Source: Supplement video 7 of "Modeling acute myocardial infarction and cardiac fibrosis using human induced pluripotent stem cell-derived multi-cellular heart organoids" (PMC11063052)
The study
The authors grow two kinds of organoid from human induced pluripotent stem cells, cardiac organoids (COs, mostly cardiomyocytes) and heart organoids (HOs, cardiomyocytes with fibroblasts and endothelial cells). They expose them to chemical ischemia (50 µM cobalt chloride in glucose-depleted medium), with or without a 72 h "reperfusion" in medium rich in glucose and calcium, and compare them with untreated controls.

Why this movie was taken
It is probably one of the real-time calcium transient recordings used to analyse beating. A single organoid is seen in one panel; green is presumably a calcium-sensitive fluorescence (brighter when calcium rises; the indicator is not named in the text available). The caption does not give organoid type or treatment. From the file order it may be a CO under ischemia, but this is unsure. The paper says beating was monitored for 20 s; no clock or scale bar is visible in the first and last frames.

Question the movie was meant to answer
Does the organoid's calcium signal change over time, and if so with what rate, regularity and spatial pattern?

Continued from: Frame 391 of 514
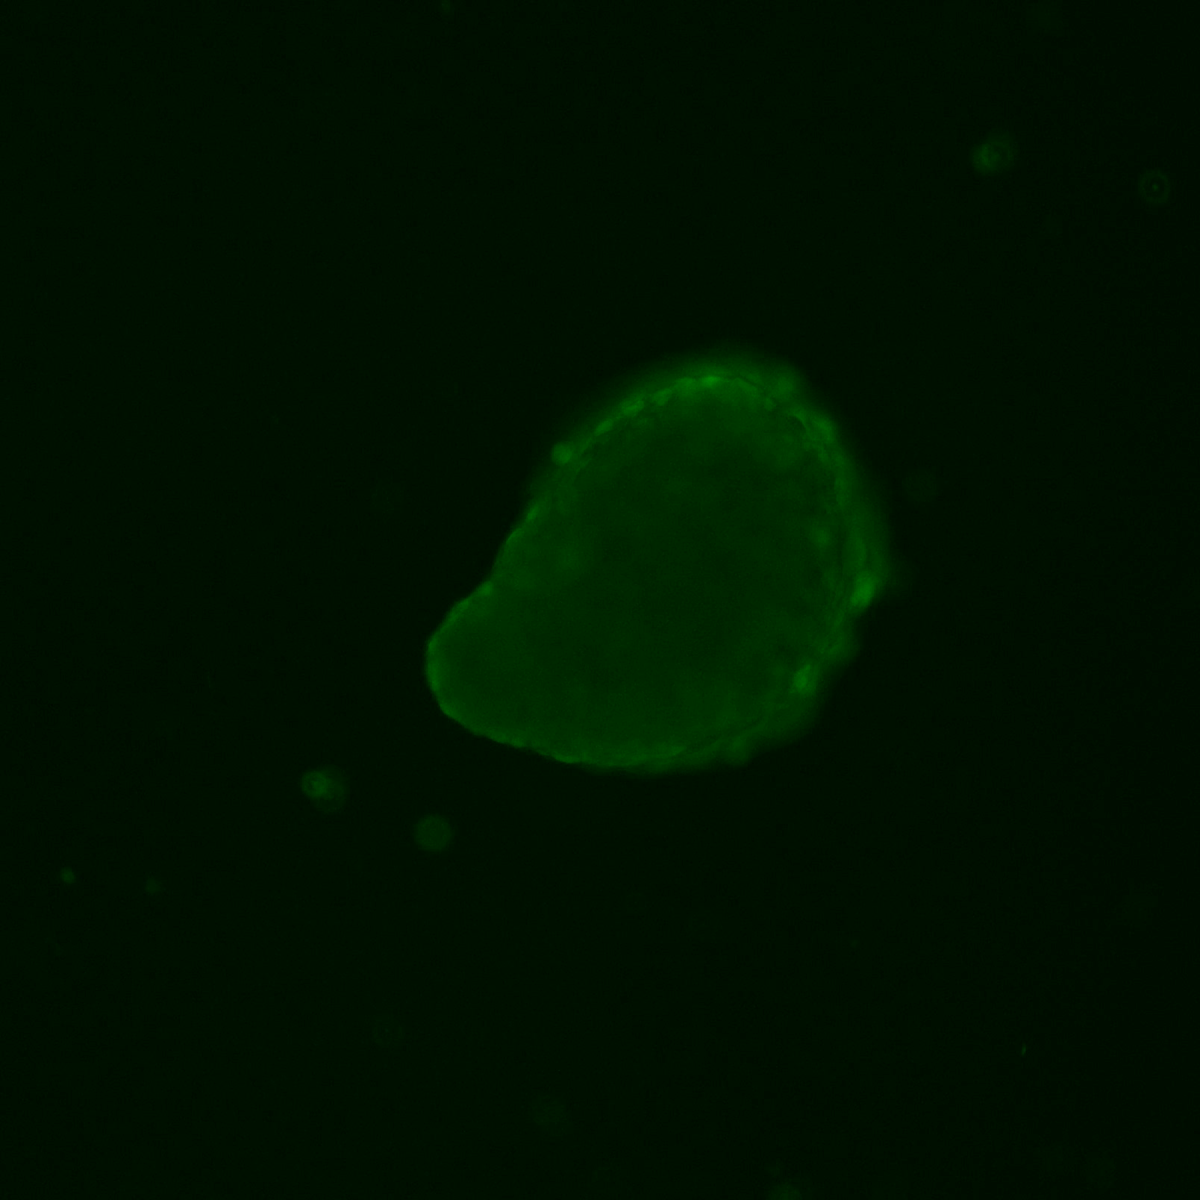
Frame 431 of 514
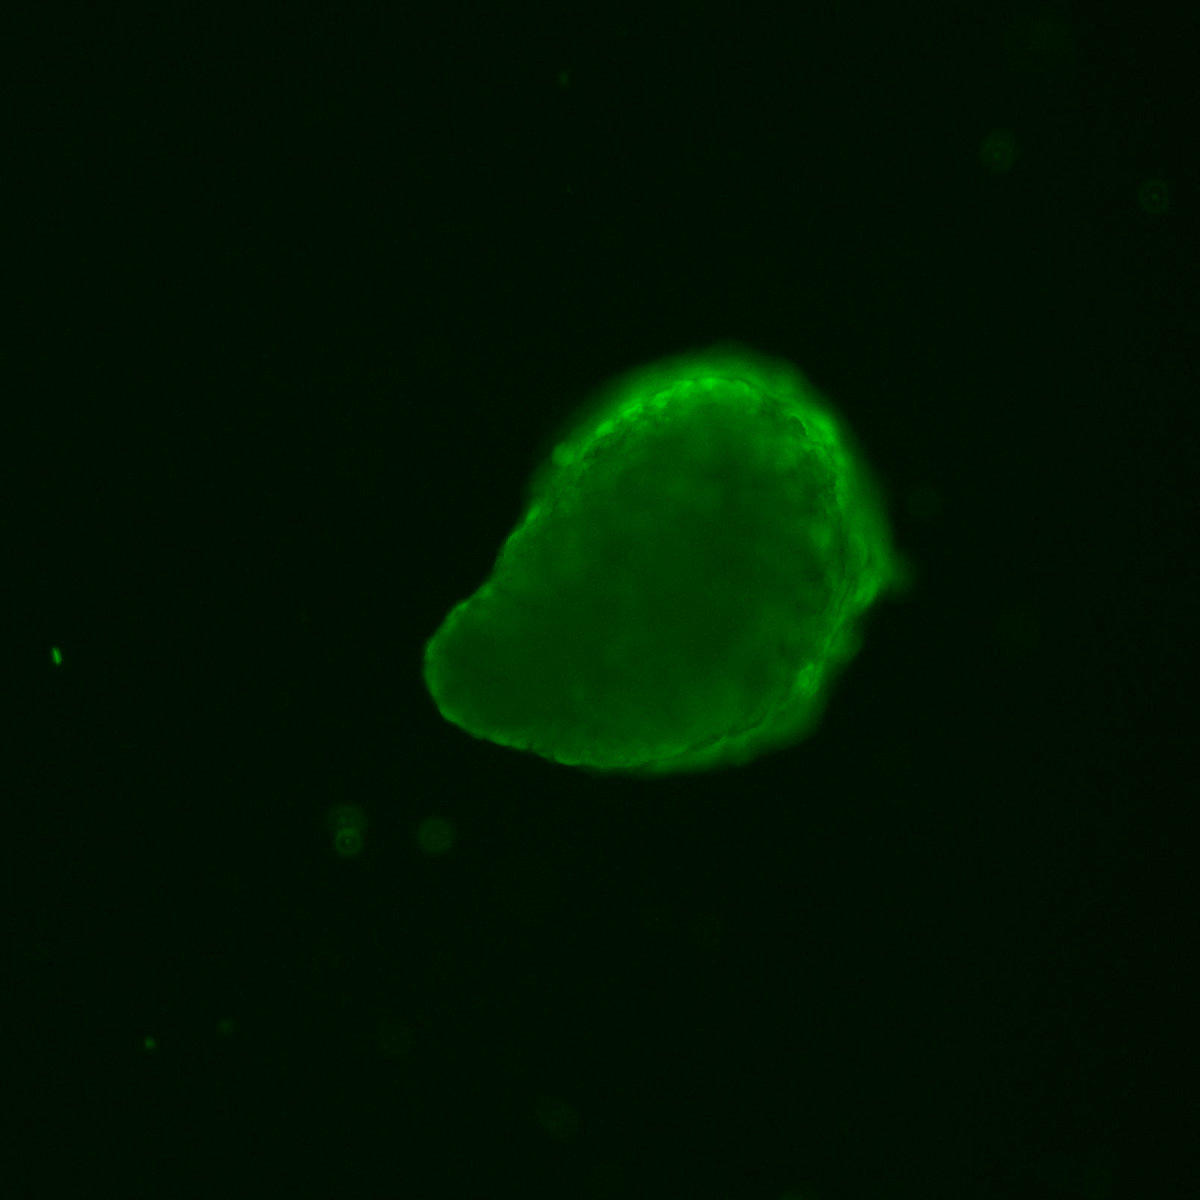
The cardiomyocytes fire an eleventh tissue-wide calcium transient after a full rest, so the late tenth beat did not lead to block. The slight excess at frame 391 fades by about frame 398, and body, rim and lobe are low in the next three recorded images, which fill frames 398–427. Calcium is then caught partway up, at about a quarter of its peak, in body, lobe and rim together at frames 428–430, and by frame 431 all are bright, with the upper rim again highest and the lobe weaker. SERCA and the exchanger therefore still restore diastole before each new cycle of L-type entry and store release.

This interval is about 43 frames. With only three images across the pause, a brief local event could be missed, but a full beat would have left decaying calcium behind and none is seen. Ten intervals average about 41 frames, near 38 beats per minute if the movie spans 20 s. No local event appears beside the few persistently bright broad-side cells. The lobe and rim begin to shift as calcium peaks, so contraction follows again.

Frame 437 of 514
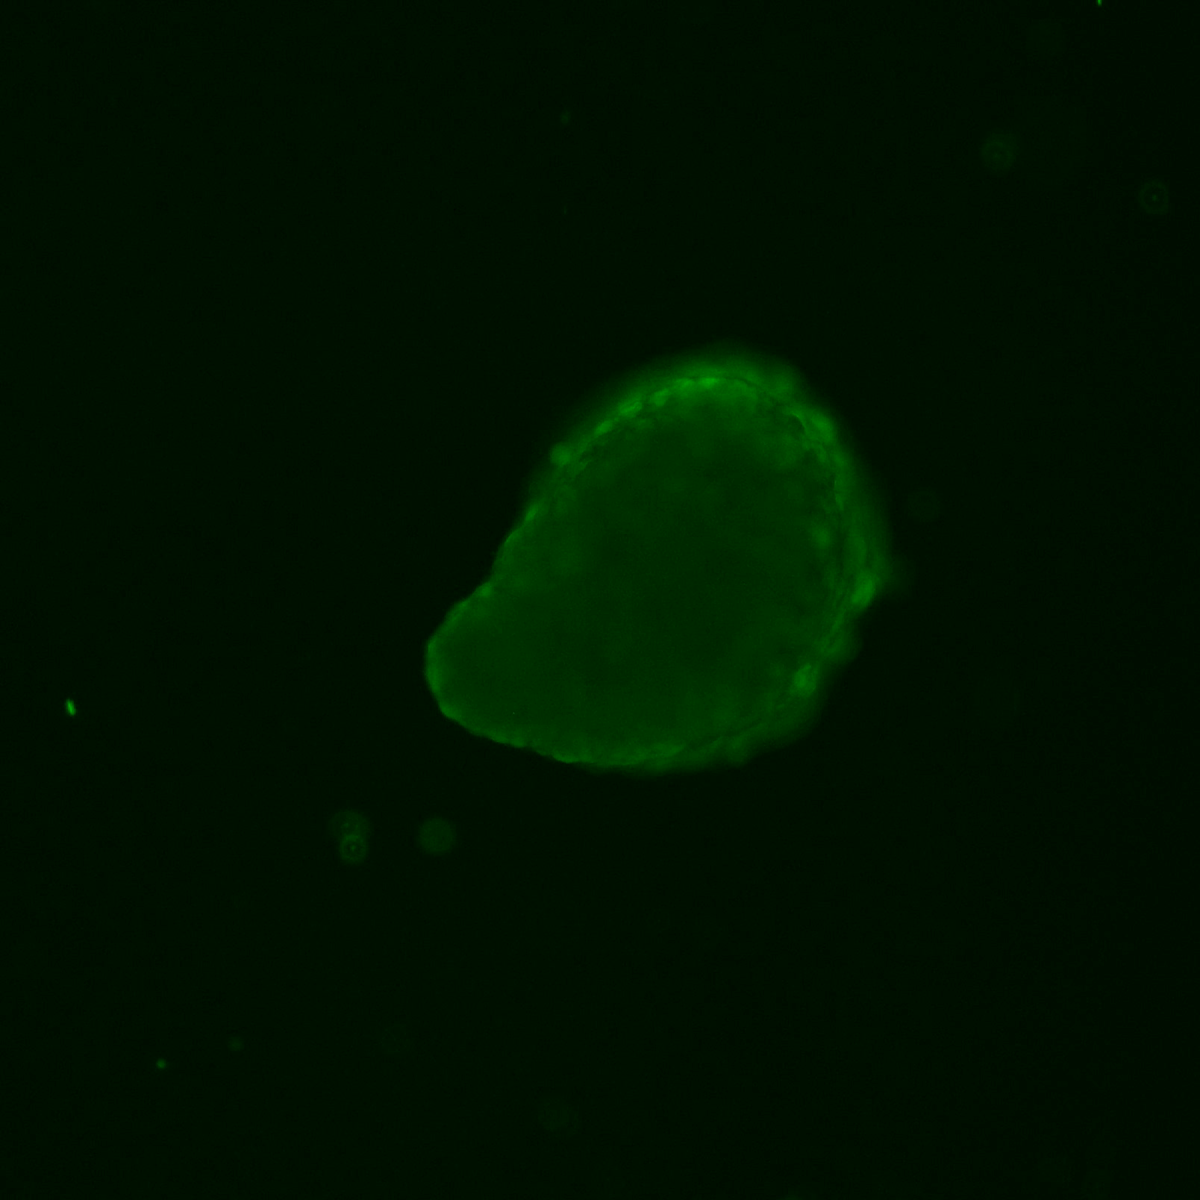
The cardiomyocytes are clearing calcium from the eleventh beat. Body, lobe and rim all fall together from their bright phase at frame 431 to about a quarter of the rise by frame 436, about 0.2 s if the movie spans 20 s. This shared decline suggests that store release has ended throughout the tissue, with SERCA returning calcium to the stores and the sodium-calcium exchanger probably removing the rest. The upper rim again keeps the most excess because it rose most, while the few bright broad-side cells stand out mainly because their resting signal is high.

The fall looks stepped, but the bodies outside also stand still between frames 434 and 435 and between 436 and 437, with a clear move between the pairs. Each recorded image therefore fills two or three frames, and the steps are not pauses in pumping. The rim cells are most displaced at frames 434–435, when calcium is already falling, and then slide back, so relaxation follows calcium clearance by about 0.1 s.

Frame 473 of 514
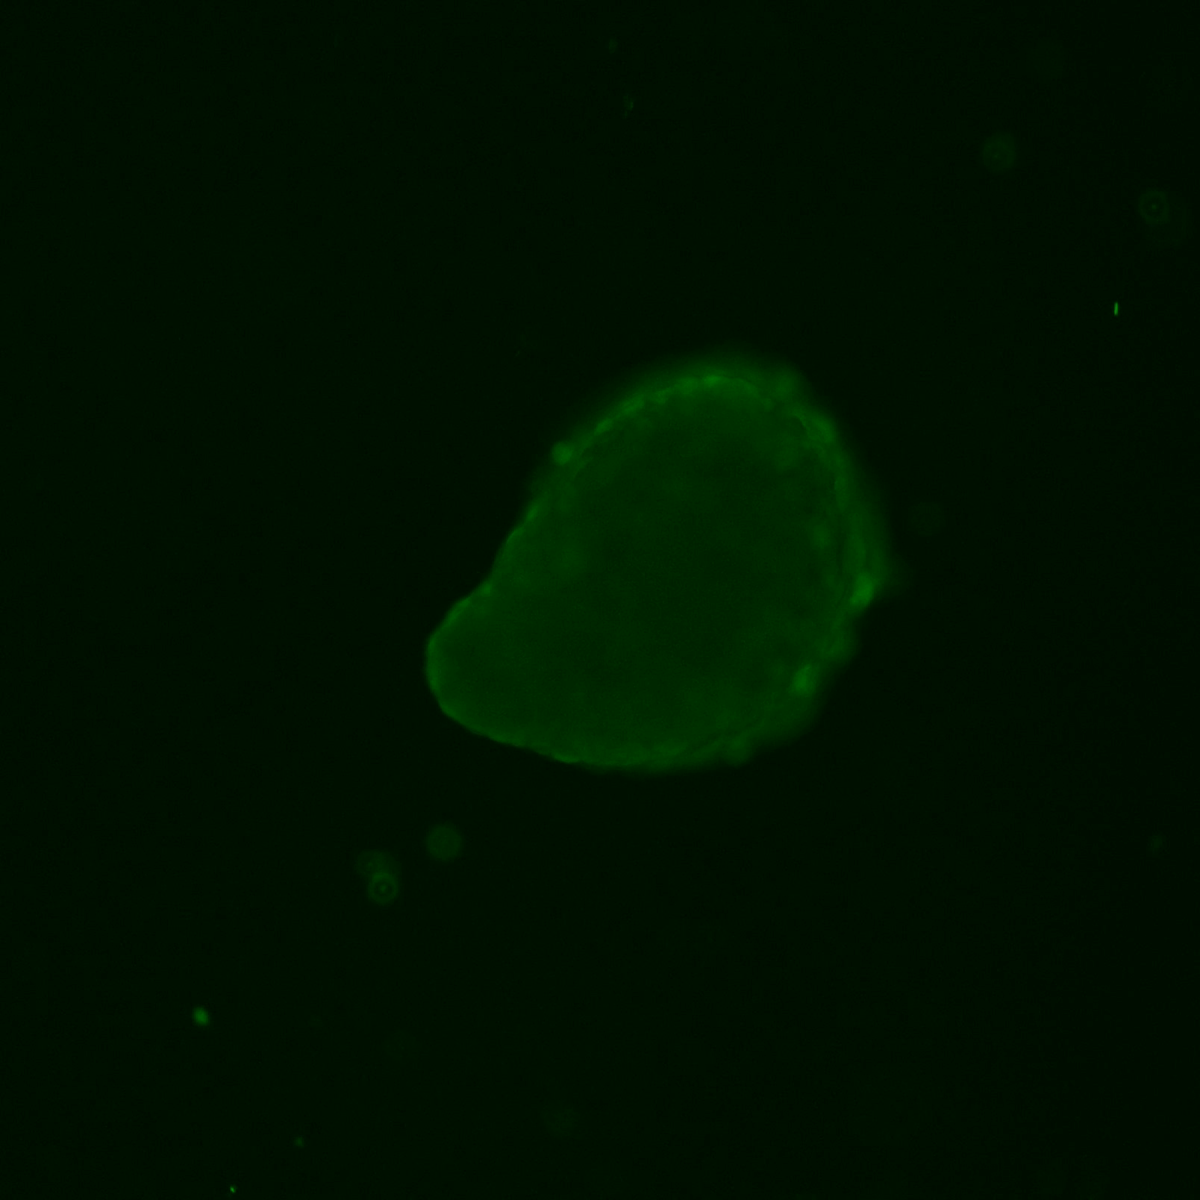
The cardiomyocytes finish clearing calcium from the eleventh beat and then rest, with no twelfth beat by frame 473. The remaining excess fades to a trace along the upper rim by frame 443 and is essentially gone by frame 449. Body, lobe and rim then stay low and steady, so SERCA and the exchanger again restore diastole, with no visible rise in resting calcium late in the recording.

The eleventh onset (frame 428) is now 45 frames back, so the next beat is slightly overdue against the early 37–40 but within the range of the later intervals. One image is held for eight frames at 455–462 and the bodies outside then advance by only about one step, so frame counts alone cannot show how much the pacing cells have slowed. A beat hidden there is unlikely, because no decaying excess follows it. The few bright broad-side cells again excite no neighbours.

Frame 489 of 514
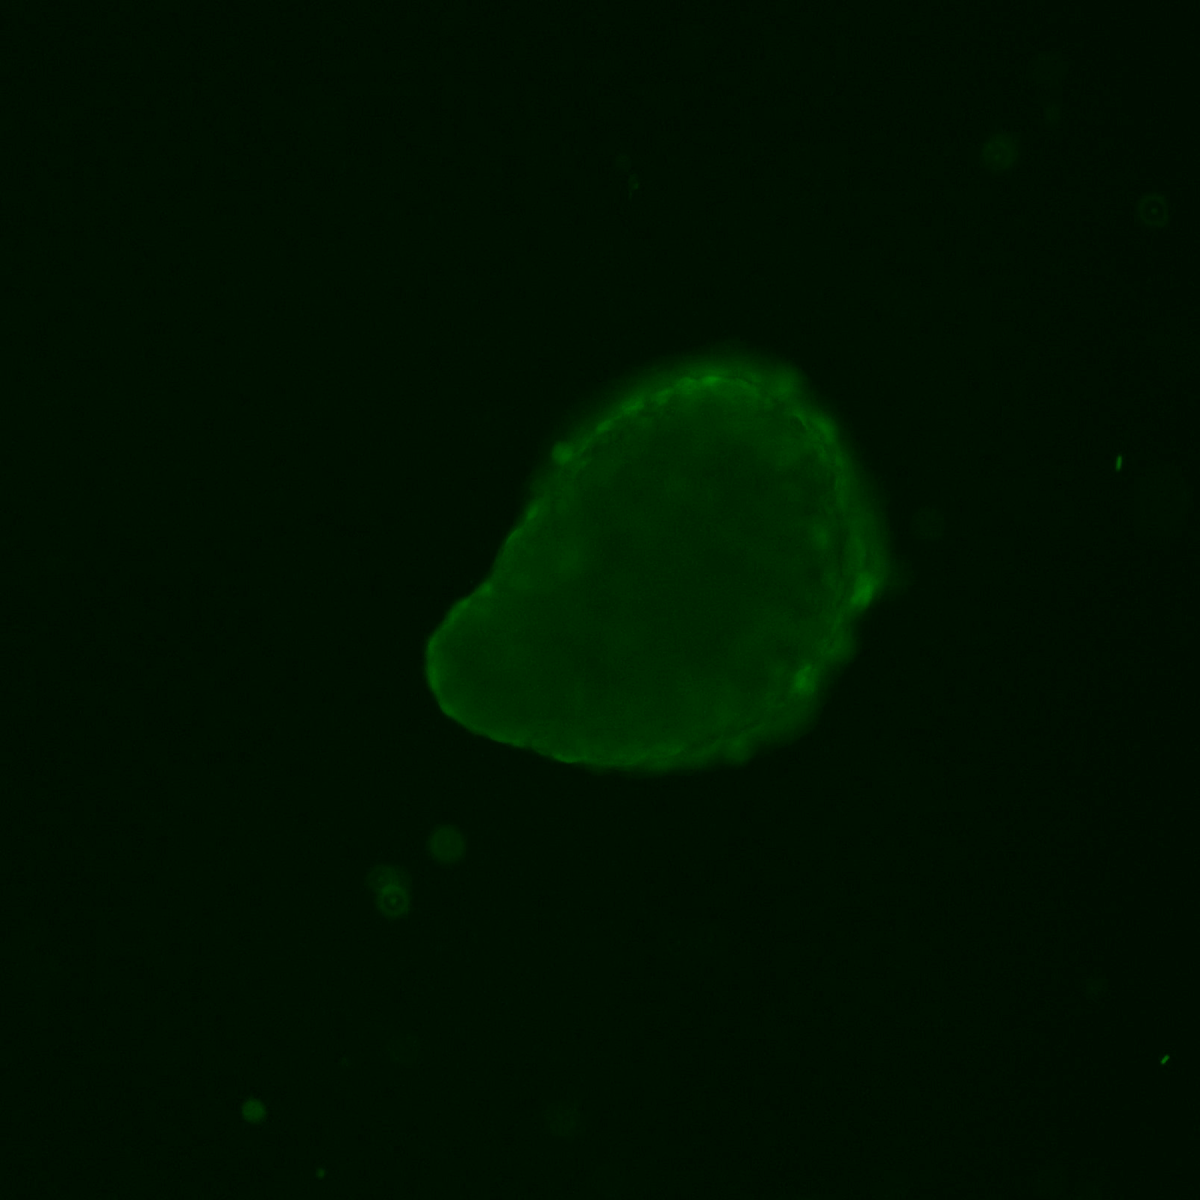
The cardiomyocytes fire a twelfth tissue-wide calcium transient, so the slightly overdue pause ended in a normal beat. The rise is caught partway: from rest at frame 473, calcium is already about half raised in body, lobe and rim together at frame 476, and higher by 478, most clearly along the upper rim. The shared early rise supports fast gap-junction conduction, with ryanodine-receptor release probably still building. The underside is slightly further along its rise than the upper rim, but organoids in the authors' other recordings show the same bias, so it probably comes from camera readout and no travelling front is resolved. Calcium is falling by frame 481, leaves a modest excess at 484 and is near rest by 489. The excess drops to about 42% with each new image, almost exactly as in the first beat, so clearance by SERCA and the exchanger has probably not slowed.

The bodies outside drift fairly evenly here, making this a trustworthy time course: roughly 0.1–0.2 s up and 0.4 s down if the movie spans 20 s. This interval is about 48 frames, and all eleven average about 41–42 (near 37 beats per minute), so some pacemaker slowing is likely, though repeats in playback exaggerate it. At equal calcium, the rim cells are unmoved during the rise but displaced by about 1% of the organoid's length during the fall, so this is a true, delayed contraction.

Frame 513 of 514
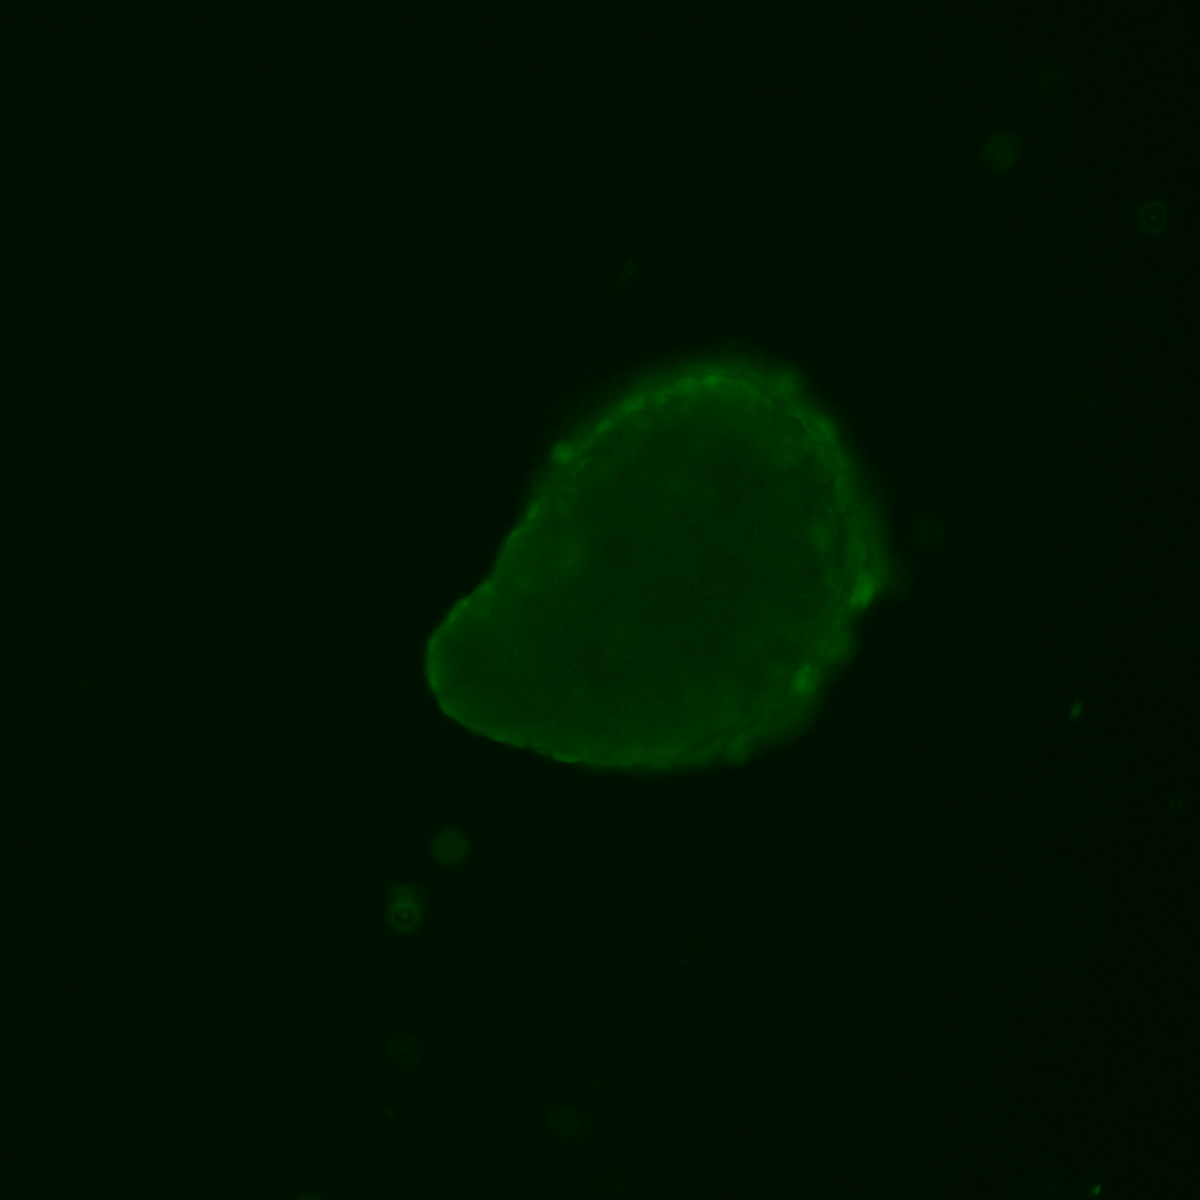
The cardiomyocytes end the recording in diastole: the slight upper-rim excess left by the twelfth beat fades soon after frame 489, and body, rim and lobe stay low and steady through frame 513. SERCA and the exchanger have again restored the resting level. At the average spacing of 41–42 frames, the thirteenth beat would start near frames 516–518, so this silence is not a missed beat.

Across the movie, twelve tissue-wide transients, each followed by a return to baseline, show automatic pacing at about 40 beats per minute early and 34 late if it spans 20 s, with strong coupling and no resolved wave origin. The late slowing is probably real but partly inflated by repeated images. The rise of each beat shrinks by about a quarter to a third while the resting signal falls by about a tenth; twitch size changes less and clearance not at all, and organoids in some of the authors' other recordings fade similarly, so dye fading is more likely than failing calcium release. The rim always peaks above the lobe, and no local discharges or rise in resting calcium appear. Severe calcium-handling failure is therefore unlikely, but milder ischemic effects cannot be excluded without the treatment and an untreated control. Every beat moves the tissue slightly, though the force stays unknown.

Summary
Spontaneously depolarising cardiomyocytes probably excite their neighbours through gap junctions. L-type entry and ryanodine-receptor release then raise calcium, and SERCA and the sodium-calcium exchanger clear it. These molecules are inferred from other heart cells; the movie shows only the presumed calcium signal and a small movement. Twelve tissue-wide transients began at about frames 19, 56, 94, 133, 173, 213, 250, 296, 338, 385, 428 and 476; frame 1 probably caught the tail of one more. If the movie spans 20 s, the first starts near 0.7 s and the last near 18.5 s. In evenly played beats calcium rose in roughly 0.1–0.2 s and fell in about 0.4 s, and this fall was as fast in the twelfth beat as in the first. Body, rim and lobe took part every time, then returned to a low resting level, as at frame 513. The upper rim more than doubled or tripled its signal, the lobe rose by 50–85%. About 0.1 s after each well-sampled calcium peak the rim cells were displaced by about 1% of the organoid's length, then slid back, so calcium still drives contraction. No early beat, local discharge or rise in resting calcium appeared, so severe failure of calcium handling is unlikely.

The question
The movie answers this partly. The calcium signal clearly changes over time: compare rest at frames 1, 131 and 513 with high calcium at 97, 134, 173, 250, 299 and 386. Twelve onsets give a mean interval of 41–42 frames, or 1.6 s and 37 beats per minute if the movie spans 20 s. The first six intervals are regular, 37–40 frames with a mean of 38–39; the next five are 42–48 with a mean of 45. Each recorded image fills two or three frames, and some are held for 5–11, so single intervals and upstrokes are uncertain by a few frames. Spatially, the tissue fires almost as one, with a strong rim and weak lobe. The underside is always slightly ahead of the upper rim, but organoids in the authors' other recordings show the same bias, so it is probably camera readout and no wave origin is resolved. Without treatment, control or clock, any effect of ischemia cannot be judged.

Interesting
1. The pacemaker slows after the sixth interval, by about 17% in frames, or roughly 10% when held images are discounted. Falling ATP, light stress or cooling could do this. One sinking body outside keeps nearly the same drift per frame throughout, which favours real slowing; confidence is moderate. Longer time-stamped recordings at controlled temperature and varied light dose would test it.

2. Each beat's calcium rise shrinks by about a quarter to a third over the movie, while the resting signal falls by about a tenth, the movement shrinks less and clearance stays constant. Dye fading over a steady background would do this, and organoids in some of the authors' other recordings fade similarly; weaker calcium release is less likely. Ratiometric imaging or lower light would separate them.

3. A few broad-side cells stay bright at rest. Their signal swings with each beat by about as much as the cells around them, so it changes less only as a fraction of rest. They may be heavily loaded myocytes, or injured cells or non-myocytes lit by beating neighbours. Confocal ratiometric imaging, a viability dye and later troponin, vimentin and CD31 staining would separate these.

